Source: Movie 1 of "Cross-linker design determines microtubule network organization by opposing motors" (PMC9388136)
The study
The authors mix purified tubulin with purified human mitotic motors in sealed flow chambers, without cells, and use microscopy and simulations to study how motors of opposite directionality and different cross-linker design organize microtubules. HSET (kinesin-14) walks toward microtubule minus ends; KIF11 (kinesin-5) walks toward plus ends.

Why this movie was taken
It is part of the basic description of each motor acting alone. Both panels contain 35 µM porcine brain tubulin, a small fraction labelled with CF640R (magenta), with docetaxel to promote microtubule nucleation. Left (a): 10 nM HSET. Right (b): 60 nM KIF11. The motors carry fluorescent tags (mCherry-HSET, KIF11-mGFP), but the labels give a colour only for tubulin; whether a motor channel is also shown is unsure. Spinning-disk confocal, 33 °C, x-y view, probably at the chamber midplane. One frame per minute; the printed clock runs from 0 to 60 min, and imaging began 3 to 4 min after warming. Scale bar 150 µm.

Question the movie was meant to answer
How is the microtubule material arranged over time with each motor alone, and do the two panels differ?

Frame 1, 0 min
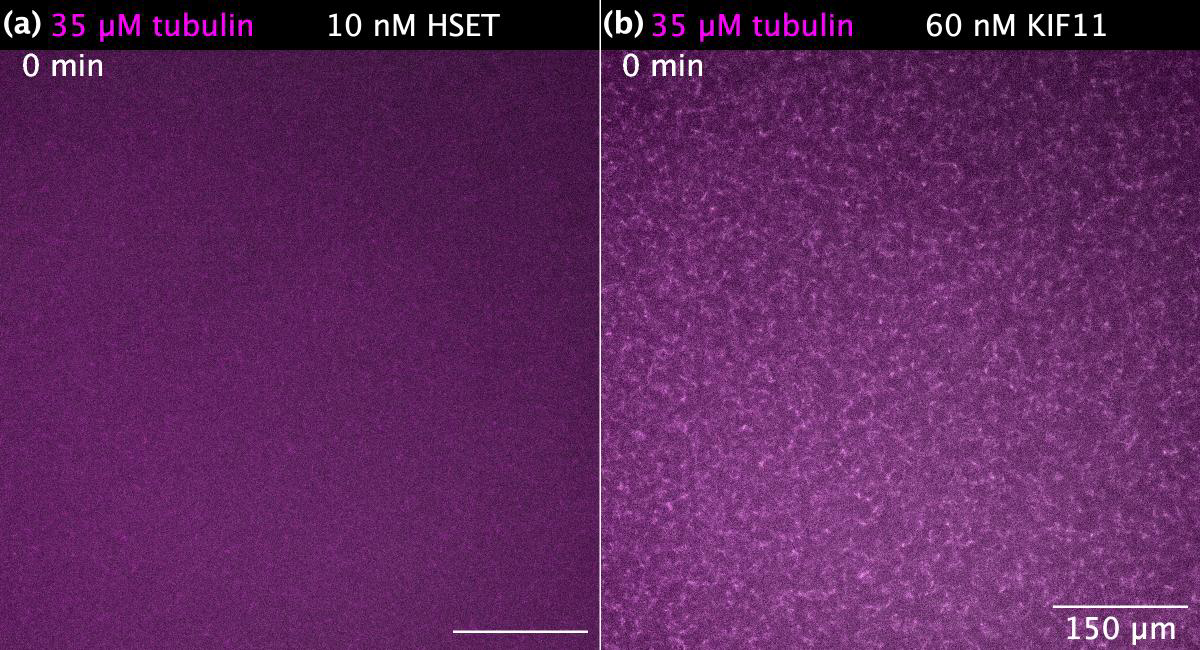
Purified tubulin is polymerizing here into microtubules, with docetaxel promoting nucleation, and one type of motor is present to cross-link and slide them. From other work, HSET is a dimer with paired minus-end-directed motor heads and a non-motor microtubule-binding tail, whereas KIF11 is a tetramer with plus-end-directed heads at both ends. Both can slide antiparallel microtubules apart, and a motor that lingers at filament ends can gather those ends into asters. With no centrosomes or chromosomes present, any order must come from the filaments and motors themselves. The experiment asks what arrangement each motor produces alone.

The two mixtures already differ. A second displayed channel is not a fixed fraction of tubulin, so it is most likely the tagged motor in each panel. With HSET, tubulin and motor are both almost uniform, so tubulin is either still largely unpolymerized or in microtubules too short, sparse or evenly spread to resolve at this scale. With KIF11, small foci and short strands fill the field, but mainly in the motor signal; tubulin is hardly more patterned than in the HSET mixture, although image compression could hide fine detail. KIF11 has therefore clustered, probably on short microtubules formed in the 3 to 4 minutes of warming. Its sixfold higher concentration, or a slightly longer warm-up, could explain this head start as well as motor design. A single frame cannot show filament polarity or whether sliding has begun.

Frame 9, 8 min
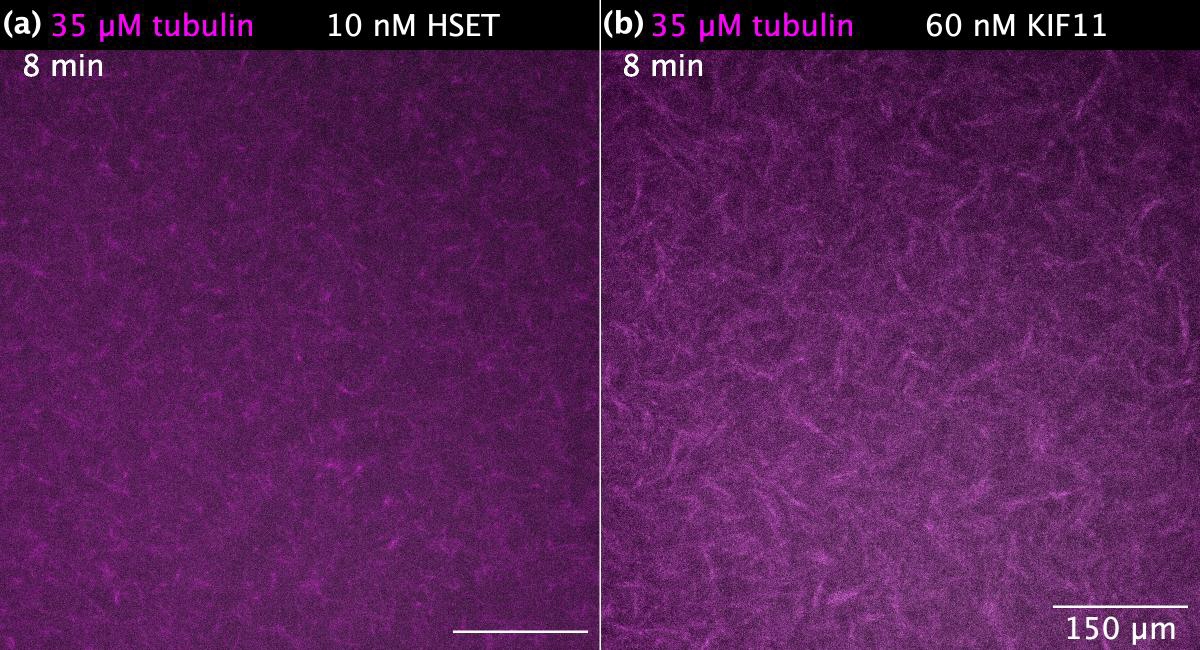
With KIF11, the motor first spreads out and the microtubules then bundle. The KIF11-rich foci fade within about 4 minutes into a nearly even texture, while tubulin becomes no less patterned, so motor clusters disperse rather than a resolved microtubule arrangement coming apart. From about 5 to 8 minutes, curved microtubule bundles tens of micrometres long emerge in many orientations, and the KIF11 signal increasingly follows them. Continuing polymerization probably gave the motor more lattice to bind, while its paired heads zippered neighbours together and slid antiparallel ones apart, favouring side-by-side alignment. Growth and crowding alone seem insufficient: in a companion movie, the same tubulin with only 5 nM KIF11 stays almost featureless for an hour. Polarity is not visible.

With HSET, organization starts later: scattered small foci and short streaks appear from about 3 minutes and strengthen slowly, remaining shorter than the KIF11 bundles, with no matching concentration of motor yet. Microtubules are therefore now assembled and locally concentrated. HSET may be starting to gather minus ends, but no clear radial asters are resolved, so short bundles remain equally possible.

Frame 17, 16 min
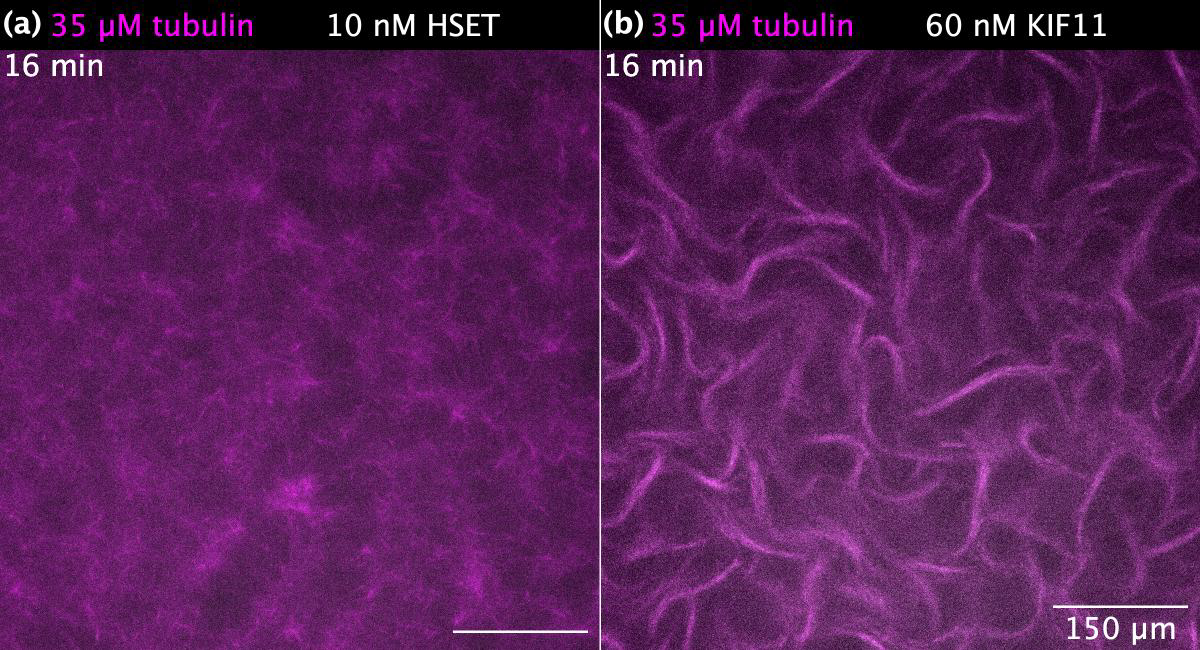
With KIF11, the microtubules coarsen into a sparser set of long bundles. The fine mesh thins from about 9 to 12 minutes as strands thicken and lengthen. By 16 minutes, bundles up to roughly 100 µm long curve, bend into hairpins and meet end to side, with dimmer tubulin between them, so material has been drawn in from the surroundings. The KIF11 signal closely follows the tubulin along the bundles, with no obvious gathering at their ends, as expected for a motor cross-linking mixed-polarity overlaps. Individual bundles also tilt, shift and extend from minute to minute. This fits KIF11 zippering neighbours together while sliding antiparallel filaments apart: a bundle that lengthens against surrounding material should buckle. Lateral merging and continued polymerization could also lengthen bundles, and sliding itself is not resolved.

With HSET, microtubules gather more slowly into diffuse patches, evident from about 12 minutes; the densest is some tens of micrometres across, and some have hair-like edges. HSET is probably drawing minus ends together locally, which favours clustering over plain short bundles, but the motor signal is not yet visibly concentrated in the patches and a radial layout is still not clear.

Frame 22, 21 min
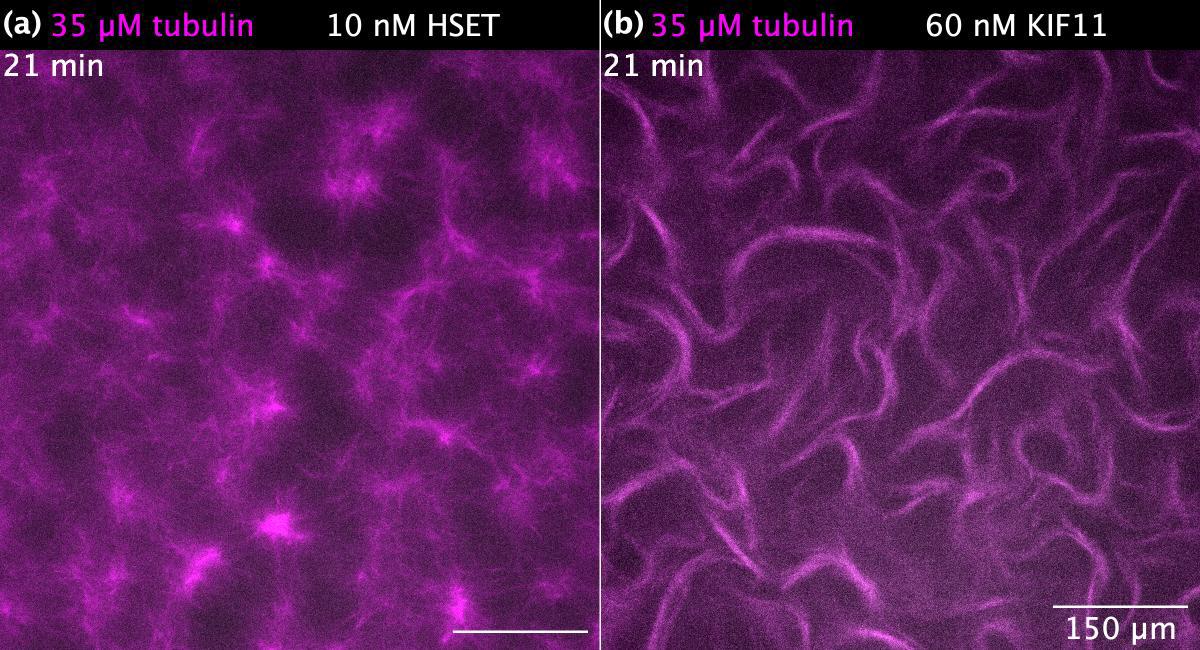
With HSET, the microtubules now contract locally into aster-like clusters. From about 18 minutes, several of the earlier diffuse patches tighten into dense foci fringed with hair-like filaments, while the tubulin between them thins. This favours redistribution over polymerization alone. From about 20 minutes the motor signal also becomes visible in the foci, brightest in the densest ones, so HSET is collecting where the filaments converge. HSET walking to minus ends and holding them while its tail grips neighbours would do this, strengthening the reading of asters with minus ends inside, though polarity remains unseen. Curved strands join some foci, perhaps microtubules shared between clusters and pulled by both. Nearly the whole field drifts the same way, by about 20 µm in three minutes, without clear merging, so this is probably bulk flow or motion of a connected network rather than coalescence.

With KIF11, bundles persist without gathering into foci. They bend further into broad arcs and hooks, and one tip curls into a nearly closed loop by about 19 minutes. This supports buckling of bundles extended by antiparallel sliding, although flow or continued growth could contribute.

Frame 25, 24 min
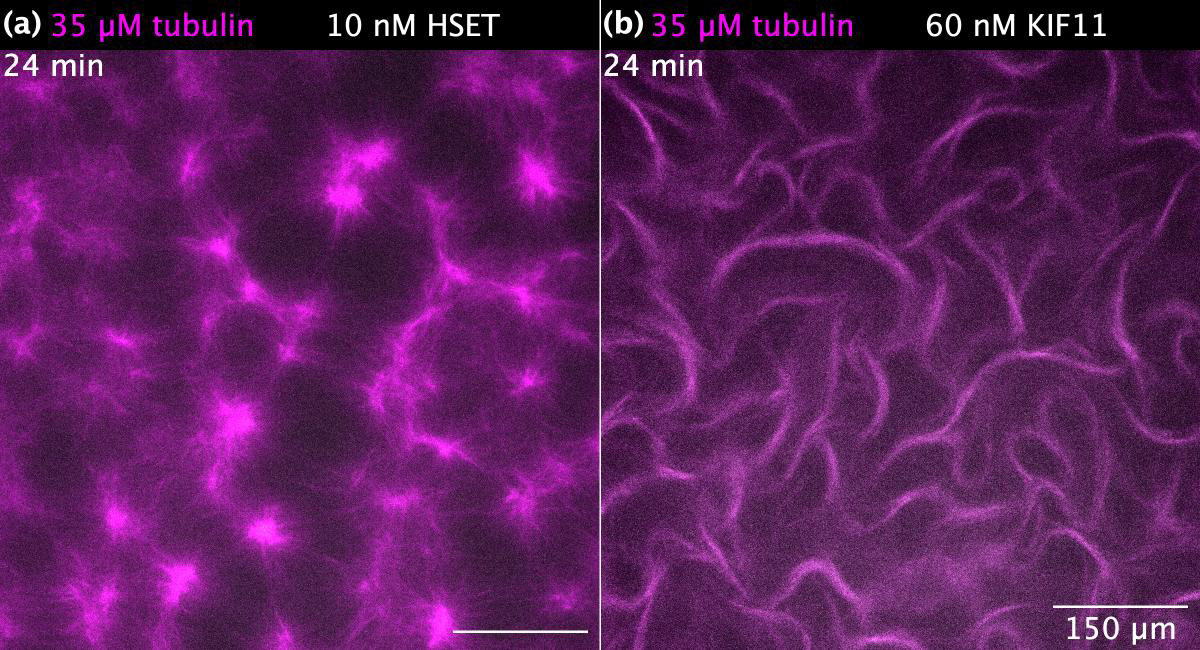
With HSET, the microtubules contract faster and their aster character becomes clearer. Foci brighten and compact each minute, many now with filaments splaying outward all round, while the spaces between them empty. Two neighbouring asters draw together from roughly 80 to 55 µm apart without fully fusing. Shared drift cannot produce that approach, so local convergence now adds to the bulk motion I favoured earlier. HSET probably cross-links microtubules from the two asters and walks toward both sets of minus ends, reeling the centres together. Elsewhere, diffuse material narrows into branched strands linking several foci, as expected if shared filaments are under tension from competing centres. Filament polarity and tension remain inferred.

With KIF11, the microtubules stay in long bundles and mainly change shape: a broad arch bows further, and others shift or curve. No bundle collapses into a focus, so extension and buckling still fit better than end-gathering, although flow could contribute to the bending.

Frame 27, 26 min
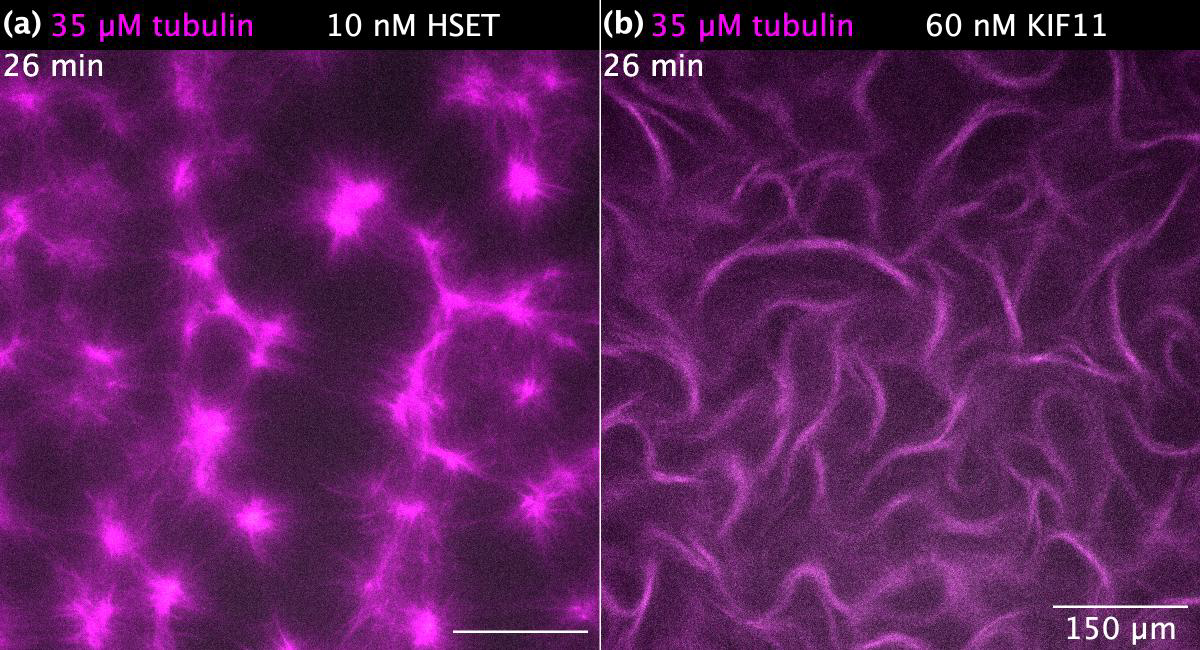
With HSET, the microtubule network pulls itself apart into separate contracting domains. The two approaching asters now join into one dense, still two-lobed body, their centres closing from about 55 to 35 µm, so probable HSET cross-bridging goes as far as partial fusion. Beside them, the loose branched strand condenses into a thicker, continuous cord with nodes, as expected if shared filaments are reeled in between several minus-end centres. The asters on one side of the central gap move away from this cord while much of the cord moves the opposite way, and the gap widens by some tens of micrometres. Uniform flow cannot do this; each domain is probably drawn toward its own better-connected neighbours, with weak links between domains lost.

With KIF11, long bundles persist without contracting. One broad arch loses its continuous outline and its end separates into finer strands, perhaps because sliding or bending splits the bundle, though tilting out of the optical section could look the same.

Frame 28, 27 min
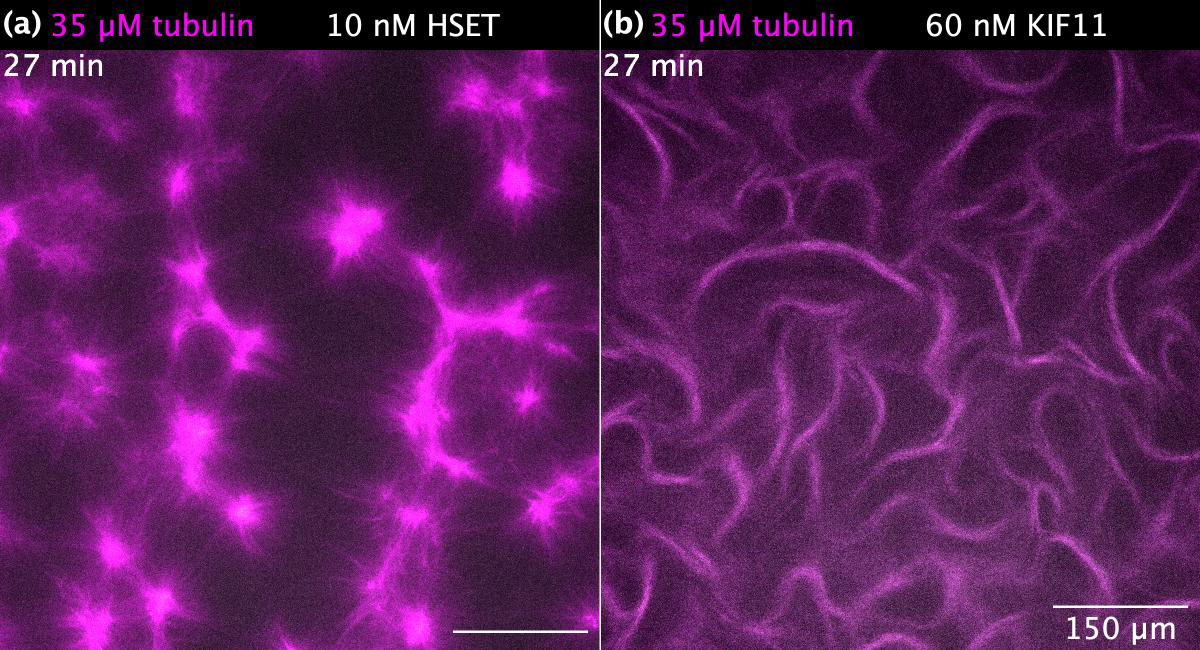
With HSET, the condensed microtubule cord now shortens along its length: its branch point and the dense node below it close from about 120 to 105 µm apart while the strand between them thickens. HSET is probably reeling in overlapping filaments at many points along the cord, so small contractions in series add up to this rapid shortening. On the far side of the gap, the ring-shaped group of asters also tightens and moves away from the cord, widening the clearing by another 20–25 µm. This supports each domain contracting toward its own connections.

The partly fused pair moves about 20 µm in nearly the same direction as the upper cord, keeping almost the same spacing from it. Faint shared filaments could tow it, but local flow remains possible. Its two lobes are still distinguishable.

With KIF11, the bundles barely change. The largest arch remains continuous with only a slight shift, so the extended bundle network is not contracting on this timescale.

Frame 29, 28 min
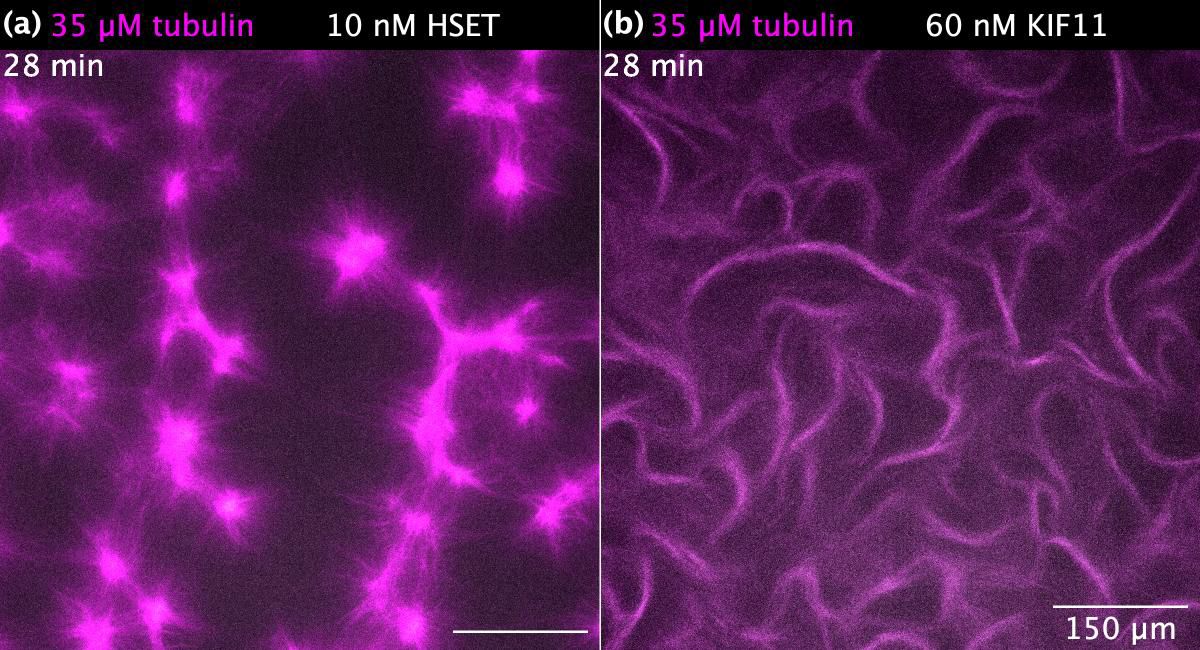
With HSET, the cord keeps shortening from end to end. Its branch point travels about 25 µm toward the dense node, which moves roughly half as far, while the asters beyond the node barely shift. Their separation falls to about 90–95 µm as the strand between them thickens and its side arm becomes shorter and denser. Graded movement like this is what many small HSET-driven slides adding up along a connected bundle should produce, and uniform drift cannot explain it.

The partly fused pair again moves with the upper cord at nearly constant spacing, with faint filaments between them, so towing gains support, although local flow is not excluded. The asters behind the upper cord stay nearly still, and their gap from it grows by about 20 µm. Across the central clearing, the ring-shaped group retreats another 15–20 µm, so domains keep separating as they contract.

With KIF11, the bundles shift only slightly and their arches persist, with no net contraction.

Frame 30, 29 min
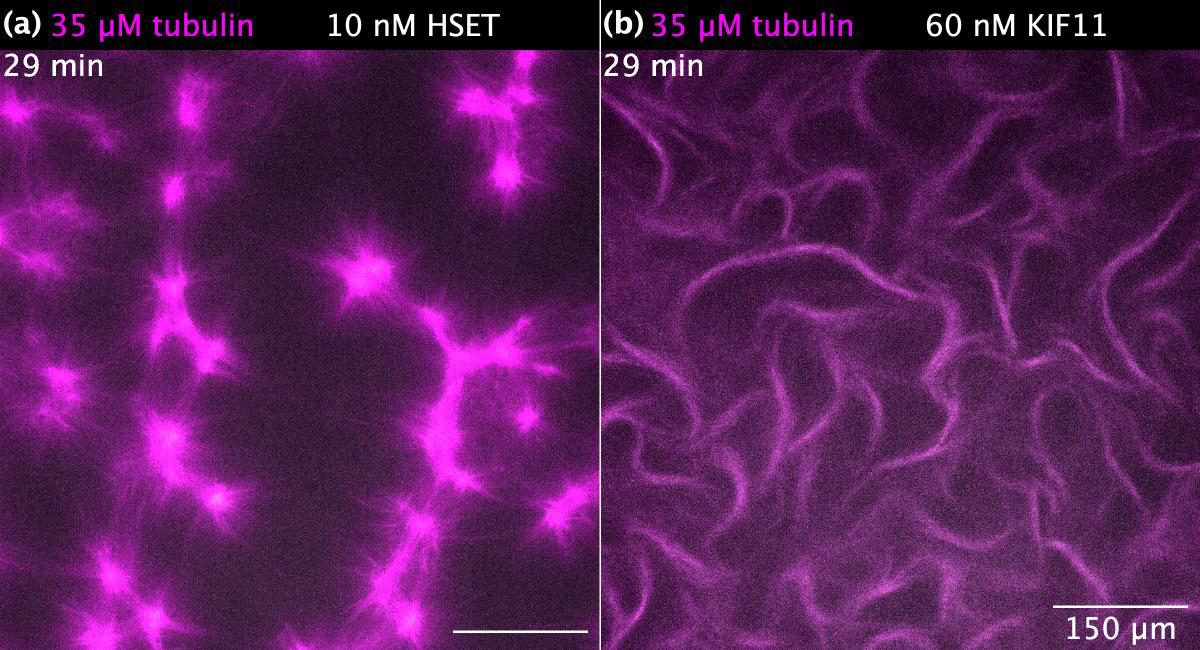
With HSET, each microtubule domain keeps shortening along its own connections. The cord's branch point moves about 20 µm toward the dense node and the node about 15 µm in roughly the same direction, bringing them roughly 10 µm closer while the strand between them thickens. The aster beyond the node hardly moves, so the node also closes on it across faint shared filaments. This repeats the graded movement expected if HSET reels in overlaps all along the bundle.

Across the clearing, the ring-shaped group narrows: its side arm retreats about 20 µm and its upper node about 14, so this is contraction and not just drift.

In tubulin, the partly fused pair now looks like one star-shaped body, but the motor signal inside it still forms two centres roughly 20 µm apart. HSET has brought the two aster cores together without merging them. The body keeps pace with the upper cord at a nearly constant 87 µm and gains about 6 µm on the branch point, as expected if faint shared filaments tow it, although local flow could carry both.

With KIF11, bundles only shift slightly and show no net contraction, so filaments stay distributed rather than gathered at ends.

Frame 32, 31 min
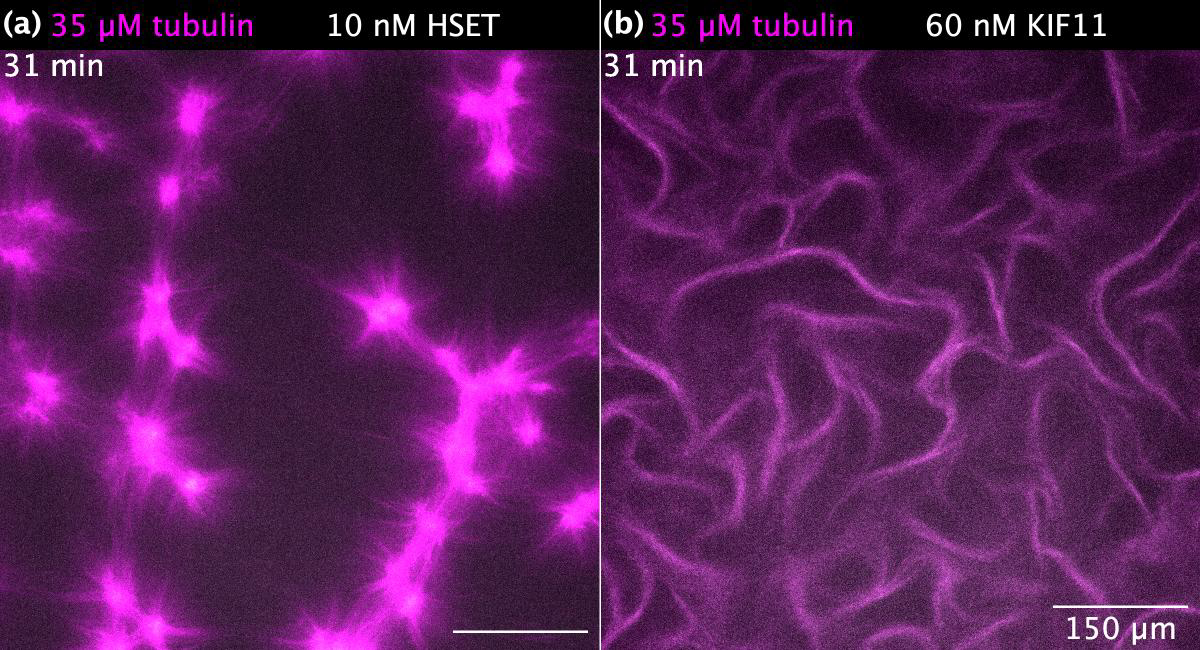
With HSET, the partly fused pair is now tied into the cord, so a shared chain of microtubules shortens as one unit. A continuous strand fills between them, and the distance from the star-shaped body to the branch point falls by about 12 µm in two minutes, which strengthens towing over local flow. Movement is again graded: over two minutes the star-shaped body travels almost 50 µm, the branch point 35, the dense node 25 and the aster beyond about 10. The branch point and node end roughly 70 µm apart. The strand to that farther aster also shortens and thickens, as expected if HSET slides overlaps all along the chain. The motor signal brightens in separate nodes strung along the cord, so the chain contains many converging centres and not just one.

Across the clearing, the ring-shaped group nearly closes as its side arm draws into the upper node. The whole group pulls outward while the asters above stay almost still, so their link lengthens. Contraction within one domain is probably stretching its weaker connections.

With KIF11, the largest arch flattens on one limb and bends on the other, but bundles neither shorten consistently nor gather into foci.

